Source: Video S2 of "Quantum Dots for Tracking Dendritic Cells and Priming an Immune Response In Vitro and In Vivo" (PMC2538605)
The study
The authors test quantum dots (QDs, bright fluorescent nanocrystals 15–20 nm in size) as labels for imaging mouse dendritic cells in culture and in lymph nodes, and as carriers of antigen.

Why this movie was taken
It is part of the basic description of how cultured dendritic cells handle QDs. Cells grown from mouse bone marrow with GM-CSF were plated on cover glass and filmed live by two-photon microscopy at 37°C in medium containing 2 nM QDs. No LPS or inhibitor treatment is mentioned for this movie. Red is QD fluorescence, the only marker described; there is no separate membrane or cell label. Single panel. The printed clock runs from 00:00 to 16:04, apparently min:s, so 300 frames are about 3.2 s apart; the paper's related stills suggest that filming began about 2 min after QD addition. The scale bar is unlabelled, probably 10 µm as in the related figure.

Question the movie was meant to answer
Does QD fluorescence associated with the cells change over time after QDs are added, how fast, and where in the cells is it found?

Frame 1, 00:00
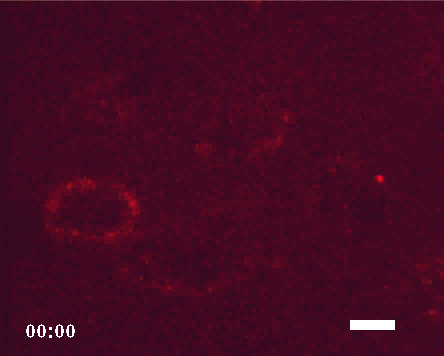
These are dendritic cells grown from mouse bone marrow with GM-CSF. In the immature state such cells constantly sample their surroundings: ruffles close over fluid to form macropinosomes, and receptors gather particles into coated pits. The cargo then passes through early endosomes toward late endosomes and lysosomes, where antigen is processed for MHC presentation (PMC4311620). A 15–20 nm QD is small enough for any of these routes. Only QDs fluoresce here, and the medium contains them, so a cell shows either as a dark shape that keeps QDs out or as a bright one that collects them. The movie asks how fast that happens and where the QDs go.

About two minutes into exposure, QDs have probably begun to bind the cell surface. One cell, roughly 20 µm across if the bar is 10 µm, is outlined by a patchy, beaded rim clearly brighter than the medium, so QDs are concentrated at or just beneath its plasma membrane; its dark interior shows that they have not filled the cytoplasm. The beads could be clusters of bound QDs or the first shallow vesicles; this resolution cannot separate them. Neighbouring cells show faint, broken arcs around areas darker than the medium, so they are in the optical slice but hold few QDs. The bright spot lies at the edge of one such dark shape, the mid-right cell, and could be a QD aggregate on that cell or an early loaded vesicle.

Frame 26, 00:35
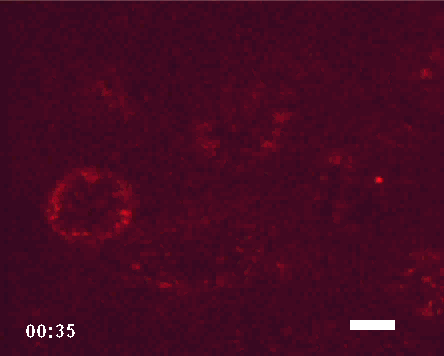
The dendritic cells keep collecting QDs at their periphery, and the brightest one is changing shape while it does so. Over 35 s its outline goes gradually from a flattened oval to nearly round, slightly narrower and taller. This is probably its actomyosin cortex remodelling as the cell shifts its contact with the glass, though a different optical slice through the cell could contribute.

Its rim has become modestly brighter and more clearly beaded, while the interior stays largely dark. QDs therefore seem to be gathering into clusters at the membrane or in vesicles just beneath it, with no clear sign yet of transport toward the cell centre. Neighbouring cells now show more distinct peripheral spots, most clearly the one at the lower right edge, so association is not limited to one cell.

The isolated bright spot has barely moved. A freely diffusing QD or small aggregate would be gone within seconds, so it is probably held on the glass or by a cell.

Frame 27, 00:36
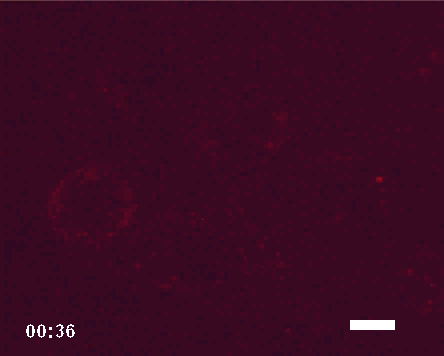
The dendritic cells have almost certainly not lost their QDs in this one-second step. The rim of the brightest cell, the spots on its neighbours, the isolated spot and the medium all dim together, which points to a change in detection, illumination or video encoding. Detachment, recycling to the surface or quenching in acidifying endosomes would differ from cell to cell and should not reach the medium at the same moment. Blinking of individual QDs would not be synchronised across the field either.

The brightest cell keeps its nearly round outline and dark interior, and its remaining signal is still peripheral. QDs therefore appear to remain at or just beneath the plasma membrane, with no visible move inward.

This jump does not undermine the gain seen before it. Over the first 35 s the medium held steady or fell slightly while the brightest cell's signal above it rose by about 30% and the lower-right neighbour's also rose, so QDs probably were accumulating there, although the brightest cell's change of shape or focus could contribute. Brightness before and after the jump cannot be compared directly.

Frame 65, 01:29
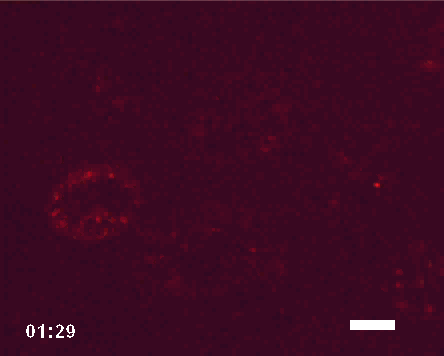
The brightest dendritic cell now appears to hold QDs in discrete compartments, some of them inside its edge. The shared dimming deepened until about 00:44, then cells and the isolated spot brightened together within about two seconds, which confirms that it was not QD loss. The recovery was only partial: cells and medium both settled well below their first-35-s level, so loading must be judged from here on against this lower setting. Bright puncta then stood out along the rim, and from about 01:11 more gathered in a thickening band on the cell's lower side. By 01:29 some lie roughly 4–5 µm inside that edge if the bar is 10 µm, too deep for QDs simply bound to the outer membrane there. These are probably early endosomes or macropinosomes, perhaps being carried inward by dynein along microtubules, although no single punctum can be followed. A membrane fold or a shifted optical slice could also place surface QDs there.

The remaining dark area is probably largely nucleus, which vesicles cannot enter. The cell also flattens slightly again, so its earlier rounding was reversible. The lower-right neighbour now shows several separate puncta, suggesting similar clustering or uptake.

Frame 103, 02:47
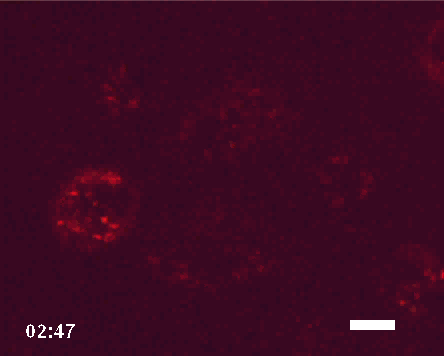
The brightest dendritic cell now holds more QDs in internal compartments, strengthening the case for endocytosis. From about 01:56, distinct puncta appear well inside the rim, first on its lower side and then across the left half. Its signal above the medium rises by about 60% from 01:29 to 02:47 while the medium does not brighten, so this is not another shared brightness change. Continued uptake and homotypic fusion of early endosomes would probably concentrate QDs this way, with motors carrying vesicles inward, though no single track or fusion is resolved.

The QD-free area shrinks toward the right side, so I probably assigned too much of it to nucleus: some was likely unloaded cytoplasm, unless the nucleus or optical slice shifted. The cell also rounds again.

Neighbours show clearer puncta or arcs, including the mid-right cell, whose outline is now marked by a ring of weak but separate puncta. The once isolated spot has moved about 3 µm inward along that cell's edge by 02:39, then dims, and at 02:47 only a weak patch remains there. A spot that travels within the cell's outline is probably bound to it or inside it; spreading of its QDs, internalisation out of the optical slice and focus loss could each explain the dimming.

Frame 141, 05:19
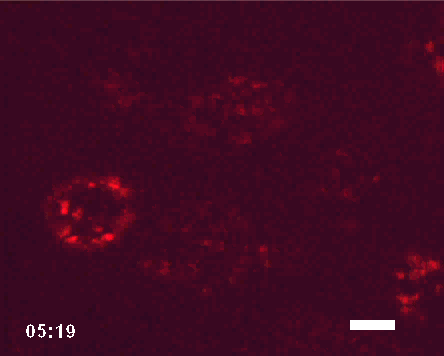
The dendritic cells are now concentrating QDs into fewer, larger and brighter compartments, and more cells are clearly loading. In the brightest cell, small puncta give way after about 04:00 to patches up to 2–3 µm across, if the bar is 10 µm. On its left side, close-set spots become one bright patch by 05:19. This fits endosomes fusing or clustering as new QDs arrive; in a companion close-up from the same study, separate puncta join into larger, lasting patches over about two minutes, but individual fusions are unresolved here. The rim persists, so surface binding probably continues alongside uptake.

The larger patches lie mostly near the cell edge, and the central dark area has reopened. Its earlier shrinkage was therefore not steady inward filling. Vesicles may move both ways around the nucleus, or the optical slice may have shifted.

The lower-right neighbour brightens most and fills with coarse puncta. The upper-right cell gains bright clumps, the upper-middle and lower-middle cells gain by about half, and the mid-right cell stays dim. The upper-left cell's puncta blur into haze without a clear fall in its total signal, so this is probably vesicle spread or focus and not QD loss. Loading thus appears uneven, perhaps reflecting different endocytic activity or maturation state.

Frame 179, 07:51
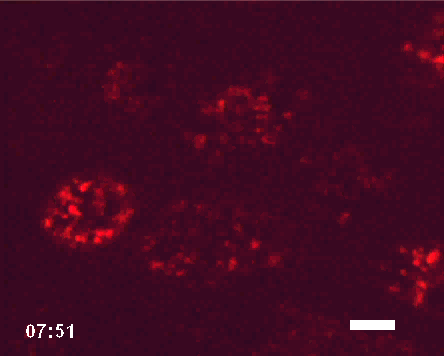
The brightest dendritic cell is spreading a growing QD load over more endosomes; its signal rises by about a third over this interval while the medium does not brighten. Its large left-hand patch gives way by about 05:43 to separate spots, and by 06:59 close-set puncta fill that side. My earlier "fewer, larger compartments" was therefore premature: the patch was probably clustered endosomes or a temporary fusion product, and new vesicles keep forming alongside.

These puncta surround an off-centre, QD-free region about 8 µm wide at 06:59, a plausible size for the nucleus. With the nucleus to the right, more cytoplasm lies on the left, so the larger number of puncta there need not mean that motors gather them at a microtubule-organizing centre. From 07:27 faint signal intrudes into the dark region, probably vesicles above or below the nucleus, or a shifted optical slice.

The upper-middle cell goes from faint haze to distinct puncta, and the lower-middle cell gains brighter spots while the medium stays dim, so slower cells are loading too. The mid-right cell still lags but rises. Lysosomal delivery cannot be judged without a compartment marker.

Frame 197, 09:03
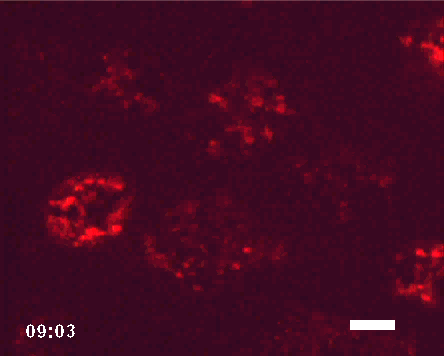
The dendritic cells keep adding QDs while rearranging the endosomes that hold them. Over these 72 s the signal of the brightest cell and of the lower-middle cell rises by about a tenth and that of the upper-middle cell slightly less, while the medium does not brighten. In the brightest cell, signal along the right edge joins into a nearly continuous arc by 08:15-08:39, while the left side keeps coarse internal puncta. The arc could be endosomes pressed between the plasma membrane and the probable nucleus, or surface-bound QDs. The faint signal that had intruded into the dark region now lies toward its left, leaving the right part clear; this fits vesicles passing around or over a nucleus, though focus could contribute.

At 09:03 puncta on the left surround a dark space about 3 µm across. This could be a vacuole or large macropinosome, or a chance ring of small endosomes; one appearance cannot decide.

The upper-middle cell's small puncta regroup into coarser clumps, probably by endosome clustering or fusion. The upper-left cell shows a broader string of spots. The mid-right cell still lags.

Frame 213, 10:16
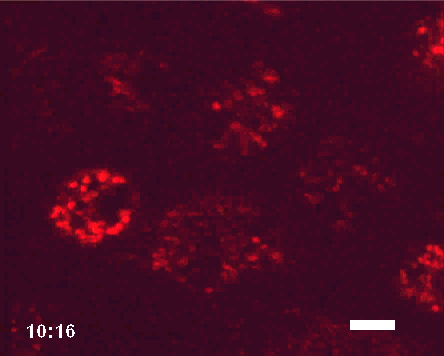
The brightest dendritic cell now holds most of its visible QDs in discrete endosomes packed around the probable nucleus, and its signal rises by about a tenth while the medium does not. At 09:44 its smeared arcs appear as rounded puncta, roughly 1-2 µm across if the bar is 10 µm, and these persist to 10:16. Because several cells sharpen between one image and the next, the endosomes did not all round up at that moment; focus or encoding improved and showed compartments that were already separate.

The QD-free region stays right of centre, about 8 µm wide, which strengthens its reading as the nucleus. Bright signal along the upper right edge is missing at 09:56, returns by 10:04 and is gone again at 10:16, leaving only a faint margin. The bright rim is therefore probably mostly vesicles moving through thin cytoplasm, so I earlier overread its persistence as surface binding. The 3 µm ring does not last, favouring a chance or transient arrangement.

The lower-middle cell gains most, by about 30%, so slower cells are loading too. The mid-right cell's puncta, weak since the first minutes, are now easier to see.

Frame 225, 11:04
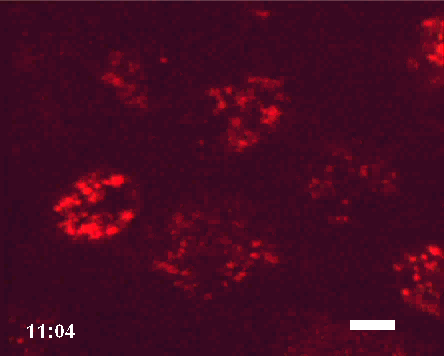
The brightest dendritic cell mostly redistributes its QD-loaded endosomes, with no net gain over 48 s, while the upper-middle cell's signal rises by about 15%. In the brightest cell, the discrete puncta crowd into coarser clumps from about 10:40, leaving two main groups above and below the probable nucleus by 11:04. The cell also flattens slightly, from about 17 to 16 µm if the bar is 10 µm. Cortical remodelling may squeeze endosomes together around the nucleus, so this looks more like clustering than fusion, though a shifted optical slice could contribute.

A curved group beside the nucleus, 3–4 µm across, appears by 10:24, is clearest at 10:32 and becomes an irregular clump by 10:40. It could be endosomes briefly surrounding a vacuole or a chance arrangement. A faint right margin persists while bright clumps shift, probably a little surface-bound QD or thin cytoplasm.

The upper-middle cell's scattered puncta gather into coarser clumps by 10:48 as its load grows. The mid-right cell retains its dim puncta and may gain slightly. Cells pause and load at different moments, so one quiet cell does not show that uptake has stopped.

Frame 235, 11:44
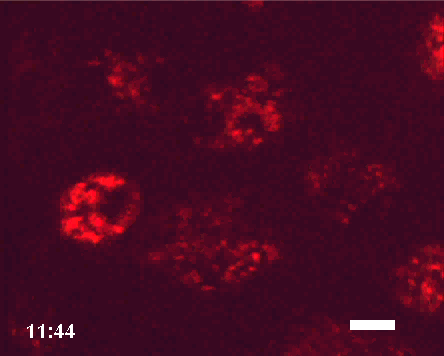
The brightest dendritic cell draws its QD-loaded endosomes closer together on the left of the probable nucleus. Its signal and the upper-middle cell's rise by about 7% and 13% over 40 s, but the medium brightens slightly too, so little of this can be credited to uptake. The groups above and below the nucleus are linked along the left side by 11:24. By 11:32 a clump sits against the nucleus's lower left border, leaving the QD-free area as a compact region about 7-8 µm wide on the right. The cell also rounds slightly, so the split I linked to cortical squeezing was brief. The left side holds about 64% of the signal, but it also holds about 60% of the cytoplasm because the nucleus is off-centre. Most of the asymmetry is therefore simple geometry; dynein-driven gathering near a microtubule-organizing centre could explain the small remainder, as could a focus shift.

The bright clump on the nucleus's lower right fades by 11:24 into a dim band that persists along the right margin, probably sparse vesicles in thin cytoplasm or surface-bound QDs.

In the upper-middle cell, endosomes encircle a dark space about 5 µm across, clear only at 11:44. This could be part of the nucleus, a vacuole or a chance arrangement. The mid-right cell remains weakly loaded.

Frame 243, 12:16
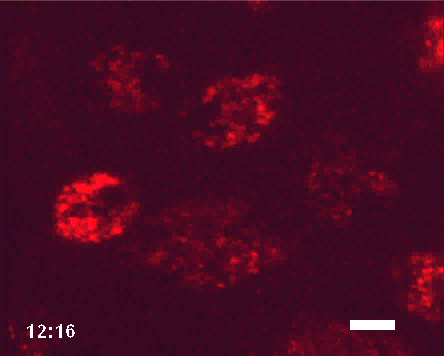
The brightest dendritic cell rearranges its QD-loaded endosomes on the left without moving the load away from that side. The clump against the nucleus's lower left border breaks up by about 12:00, leaving an upper band and a lower mass joined by puncta along the left edge. The QD-poor area now reaches leftward between them, probably as unloaded cytoplasm beside the nucleus, though nuclear movement or a focus shift could contribute. The left side still holds about 64% of the signal, so only the grouping changed. Vesicles moving both ways on microtubules could shuffle it like this: in a companion movie from the same study, the pattern of puncta changes much more slowly after nocodazole removes microtubules. Cell signal rises no more than the slight shared brightening, so no uptake can be shown over these 32 s. Along the lower right, the dim band becomes grainier, favouring sparse vesicles over a uniform surface coat.

The upper-middle cell's ring closes by 11:56 and its puncta spread into a broad oval by 12:12, so the dark space was probably not its nucleus. In the upper-left cell, puncta curve around a dark area that persists from about 12:04, a possible nucleus. The mid-right cell remains weakly loaded.

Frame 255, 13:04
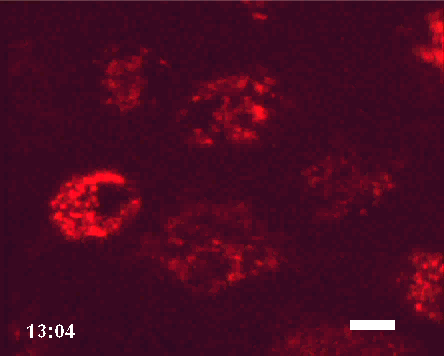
The dendritic cells load visibly over these 48 s: signal in the brightest, upper-middle, lower-middle, mid-right and upper-left cells rises by about 11–20% while the medium hardly changes. In the brightest cell, puncta have filled the leftward bay by 12:24, so that bay was cytoplasm that vesicles can enter, whereas the region right of centre stays clear and is a compact, sharply bordered area about 7 µm across by 13:04, as expected for a nucleus. The left side remains more densely packed than the right by about a fifth, so vesicles may favour that side, perhaps near the microtubule-organizing centre, although most of the imbalance reflects the larger volume of cytoplasm there.

Above the nucleus, a thick clump becomes a thinner arc about 9 µm long between 12:48 and 13:04, probably endosomes spreading through narrow cytoplasm between nucleus and plasma membrane, unless the optical slice shifted.

The upper-left cell's puncta draw into a compact oval and its outlying spots dim, through vesicle gathering, cell retraction or focus change. The mid-right cell is still the weakest, but it too is gaining.

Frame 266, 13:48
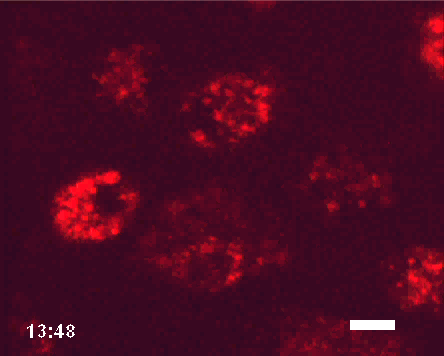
The dendritic cells keep loading, though not at the same pace. Signal rises by about 30% in the lower-right cell, 20% in the upper-left, 14% in the upper-middle and 11% in the mid-right cell while the medium barely changes. The lower-middle cell is flat. The brightest cell shows only about 2%, perhaps partly because its brightest compartments are at the top of the display range. On the left of its probable nucleus, separate puncta merge into a nearly continuous mass by 13:40-13:48. Clustering or fusion of a growing number of endosomes is likely, but a focus change could contribute; the left side has stayed denser since about 11:30, so this is a sustained tendency. The arc above the nucleus was brief: by 13:12 it had gathered into a clump at its right end, which persists. Along the lower right, the dim band develops a gap by 13:40, so its signal probably came mostly from mobile vesicles in thin cytoplasm, not a stable surface coat.

In the upper-middle cell, coarse clumps give way to rounder puncta, while a bay on its left stays clear, possibly nucleus. The lower-middle cell's puncta border a dark oval about 8 µm wide, another candidate; this part of the cell was also darker than the medium in the first minutes. The upper-left cell's puncta spread out again, so its compaction was temporary.

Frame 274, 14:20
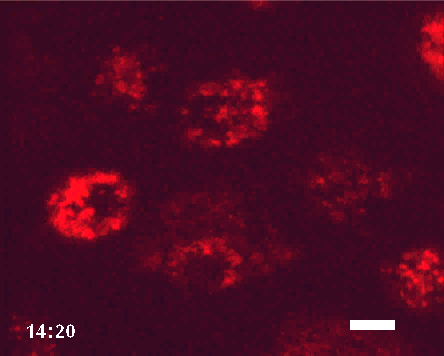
The brightest dendritic cell regroups its QD-loaded endosomes on the left without moving them away from that side. The nearly continuous mass breaks into coarse clumps with dark gaps by 14:20, yet the left side still holds about two-thirds of the cell's signal. The clump above the nucleus extends into an arc and the lower right margin's gap fills in by about 14:16. Endosomes now surround most of the probable nucleus, which fits two-way vesicle movement through the thin cytoplasm around it, although a shifted optical slice could contribute. Patches that break up this readily were probably clustered endosomes. Signal rises by about 5-9% in all the cells, but the medium brightens by a similar proportion, so the 32 s show no separate gain.

In the upper-middle cell, the outlying clump at the lower left elongates by 14:08, then gives way to puncta along the lower edge. Together with puncta above, they frame the persistent QD-free bay, roughly 5–6 µm wide, strengthening its reading as nucleus. The lower-middle cell's dark oval also persists, as expected of a nucleus rather than a passing gap. The mid-right cell's spots look less sharp again, but its total signal does not fall, so this is probably focus or spread of its vesicles and not QD loss.

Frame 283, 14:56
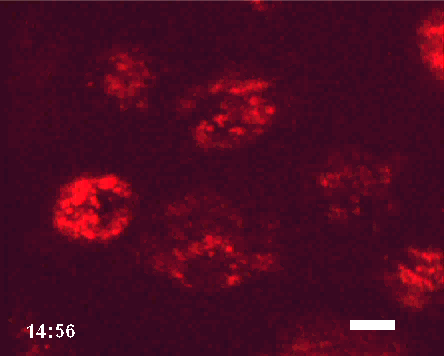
The brightest dendritic cell packs its QD-loaded endosomes more tightly on the left of the probable nucleus, with no clear net gain over 36 s. Dark gaps between the left-hand clumps mostly close by 14:56, while the QD-free area stays right of centre, narrowing to about 6-7 µm if the bar is 10 µm. The left side held about two-thirds of the signal throughout, so vesicles did not leave and return; they regrouped within the larger pocket of cytoplasm there, possibly near a pericentrosomal site. Some may press against or over the nucleus, though a focus shift could contribute. The other cells also show little gain, and several of them are far from the top of the display range, so uptake may be slowing.

In the upper-middle cell, a compact clump forms at the lower left by 14:40 and persists, while by 14:56 separate puncta along the top give way to a band about 12 µm long. Endosomes probably cluster and align in thin cytoplasm, though fusion is unresolved; the left bay persists but changes shape, so its nuclear identity remains tentative.

Puncta blur into the lower-middle cell's dark oval from 14:32, then border it clearly again by 14:56, consistent with vesicles passing over or under a nucleus, or focus drift. The mid-right cell remains weakly loaded.

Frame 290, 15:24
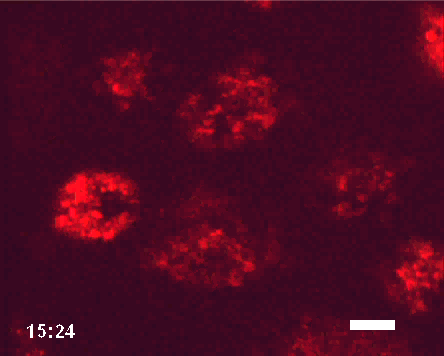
The dendritic cells are again redistributing QD-loaded endosomes, with no clear net gain over 28 s. In the brightest cell, the thick clump above the probable nucleus breaks into smaller puncta by about 15:12-15:16, while the left-hand crowd stays packed. Endosomes that separate this readily were probably clustered rather than fully fused. By 15:24 the QD-free area opens almost to the right margin, where a thin rim had closed it. The nucleus may press close to the plasma membrane there, leaving little room for vesicles, though a focus shift could contribute.

In the upper-middle cell, the compact lower-left clump disperses by 15:12, but the upper band lasts until 15:20 before breaking up. A dark space roughly 2-4 µm across persists among its lower puncta, possibly a vacuole or large macropinosome. Spots brighten on the far side of the left bay, so its nuclear identity remains tentative.

Puncta again blur into the lower-middle cell's dark oval by 15:12 and largely remain, so its earlier clarity did not establish a nucleus. The mid-right cell remains weakly loaded.

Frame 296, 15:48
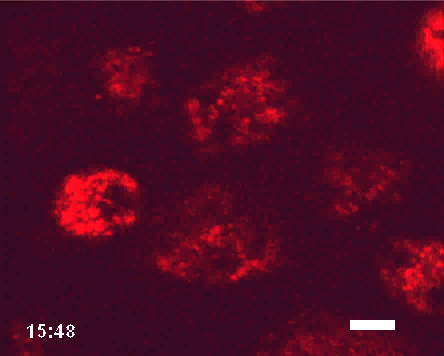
The brightest dendritic cell keeps its QD-loaded endosomes packed beside the probable nucleus, with no clear net gain over 24 s beyond a slight brightening that the medium shares. Its left-hand crowd becomes nearly continuous, while the separate clumps above the nucleus join into a curved band by 15:48. The QD-free area stays open almost to the right margin throughout, strengthening the idea that the nucleus lies close to the plasma membrane there. A thin finger of signal reaches into this area from about 15:32, probably a tubular endosome or a row of vesicles passing over the nucleus.

In the upper-middle cell, scattered left-hand puncta line up along the outer edge by 15:48, and the dark bay now opens downward. The bay changes shape, but a QD-poor area has been present on that side in much of the movie and was darker than the medium at the start, so a nucleus with vesicles moving around or over it remains possible alongside vesicle-poor cytoplasm. The lower-middle cell's lower-right puncta align into a band about 9 µm long at 15:44–15:48. A spot just outside the upper-left cell holds its place from 15:36, so it is probably in a thin process or stuck to glass. The mid-right cell remains weakly loaded.

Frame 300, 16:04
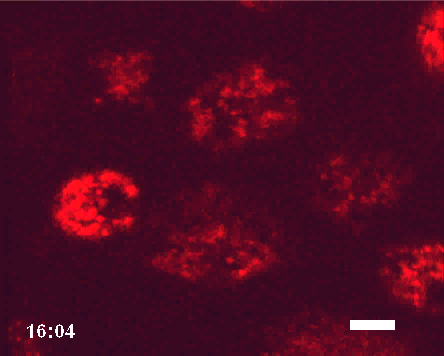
The dendritic cells end the movie still rearranging QD-loaded endosomes, with no clear net gain over the last 16 s. In the brightest cell, the left-hand crowd and the curved band above the probable nucleus persist, while the thin finger of signal shortens by 15:56 and is gone by 16:00. It was therefore probably a tubule or row of vesicles passing over the nucleus, though a small focus shift could also remove it.

In the lower-middle cell, the aligned band breaks up by 15:56, and by 16:04 its puncta surround a dark space about 3 µm across, too brief to call a vacuole. The mid-right cell's dim puncta look slightly more distinct, but it remains weakly loaded.

Across the movie, QDs move from a beaded rim into internal compartments within minutes and largely spare the probable nucleus. Signal in the well-framed cells rises about 3.5- to 5-fold between 02:47 and 14:20, more than the slow brightening of the medium, and the mid-right cell rises in proportion with the others from a much lower start. After 14:20 most cells level off. Near-saturated signal could hide further loading in the brightest cell, but not in the upper-middle or upper-left cell, so uptake may have slowed there, unless focus changed.

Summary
Immature dendritic cells continually sample their surroundings, carrying cargo from the plasma membrane into endosomes and on to late endosomes and lysosomes (PMC4311620). At 00:00 one cell is outlined by a beaded QD rim brighter than the medium, while several neighbours appear partly as dark shapes that keep QDs out. The rim brightens by about 30% in 35 s with no rise in the medium. A shared drop at 00:36, only partly reversed by 00:46, was a detection, illumination or encoding change. By 01:29, and more firmly by 02:47, puncta lie inside the edge, probably in early endosomes or macropinosomes. Neighbours load from lower starting points: the lower-right cell is coarsely punctate by 05:19, and even the weak mid-right cell shows separate puncta by 02:47. From about 07:00 the brightest cell packs endosomes around a QD-free region right of centre, probably its nucleus. Loading continues until about 14:20, most clearly between 12:16 and 13:48, and then most cells level off.

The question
Yes, cell-associated QD fluorescence rises over time. Signal in the well-framed cells rises about 3.5- to 5-fold from 02:47 to 14:20; in the brightest cell it climbs nearly linearly to about 09:15. The medium also brightens slowly, at most about twofold, so part of the late rise may be detection, but the cells gain more. Internal signal appears within about 1.5–3 minutes of filming, perhaps 3.5–5 minutes after QD addition. By contrast, MCF-7 cells showed carboxyl-coated QDs only after about 1 h, then rose almost linearly (PMC2898766). QDs move from the periphery into discrete compartments and largely spare the probable nucleus. Absolute rates are limited by the brightness step, focus shifts and saturation, and without membrane or compartment labels internalisation and endosome type remain inferred.

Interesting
1. Surface binding probably feeds much of this uptake. Bone-marrow dendritic cells drink about 2 fL per minute (PMC4311620), which at 2 nM would bring in only two or three QDs per minute, and the rim exceeds the medium from the start. Confidence is moderate, because the drinking rate was not measured here. Binding at 4°C, washout after a short pulse, and a fluid-phase dextran co-tracer would test it.

2. The brightest cell keeps about two-thirds of its signal on the left of its probable nucleus from about 11:00, but about 60% of its cytoplasm lies there because the nucleus is off-centre. Geometry explains most of the asymmetry; a density excess of roughly 30% could mark a pericentrosomal site fed by dynein, which drives most long inward movements of early endosomes in other cells (PMC3167862). Confidence is moderate for the excess, low for the cause. Nuclear and centrosome labels, z-stacks and dynein inhibition would test it.

3. Cells in the same dish load very unevenly: the mid-right cell remains weak at 16:04. A companion movie with transmitted light also shows bright, dim and unlabelled cells side by side. Confidence is high that visible signal differs, moderate that uptake does. MHC II and CD86 staining with volume imaging would separate maturation from focal depth.

4. QD-loaded patches form and break up within tens of seconds (for example, 13:48–14:20), so many are probably clusters. A companion close-up shows puncta joining into lasting patches, and another shows the pattern changing much more slowly after nocodazole, which supports microtubule-based shuffling. Confidence is moderate for reversible grouping, low for true fusion. Rab5 and LAMP1 reporters and two QD colours added in sequence would test content mixing.

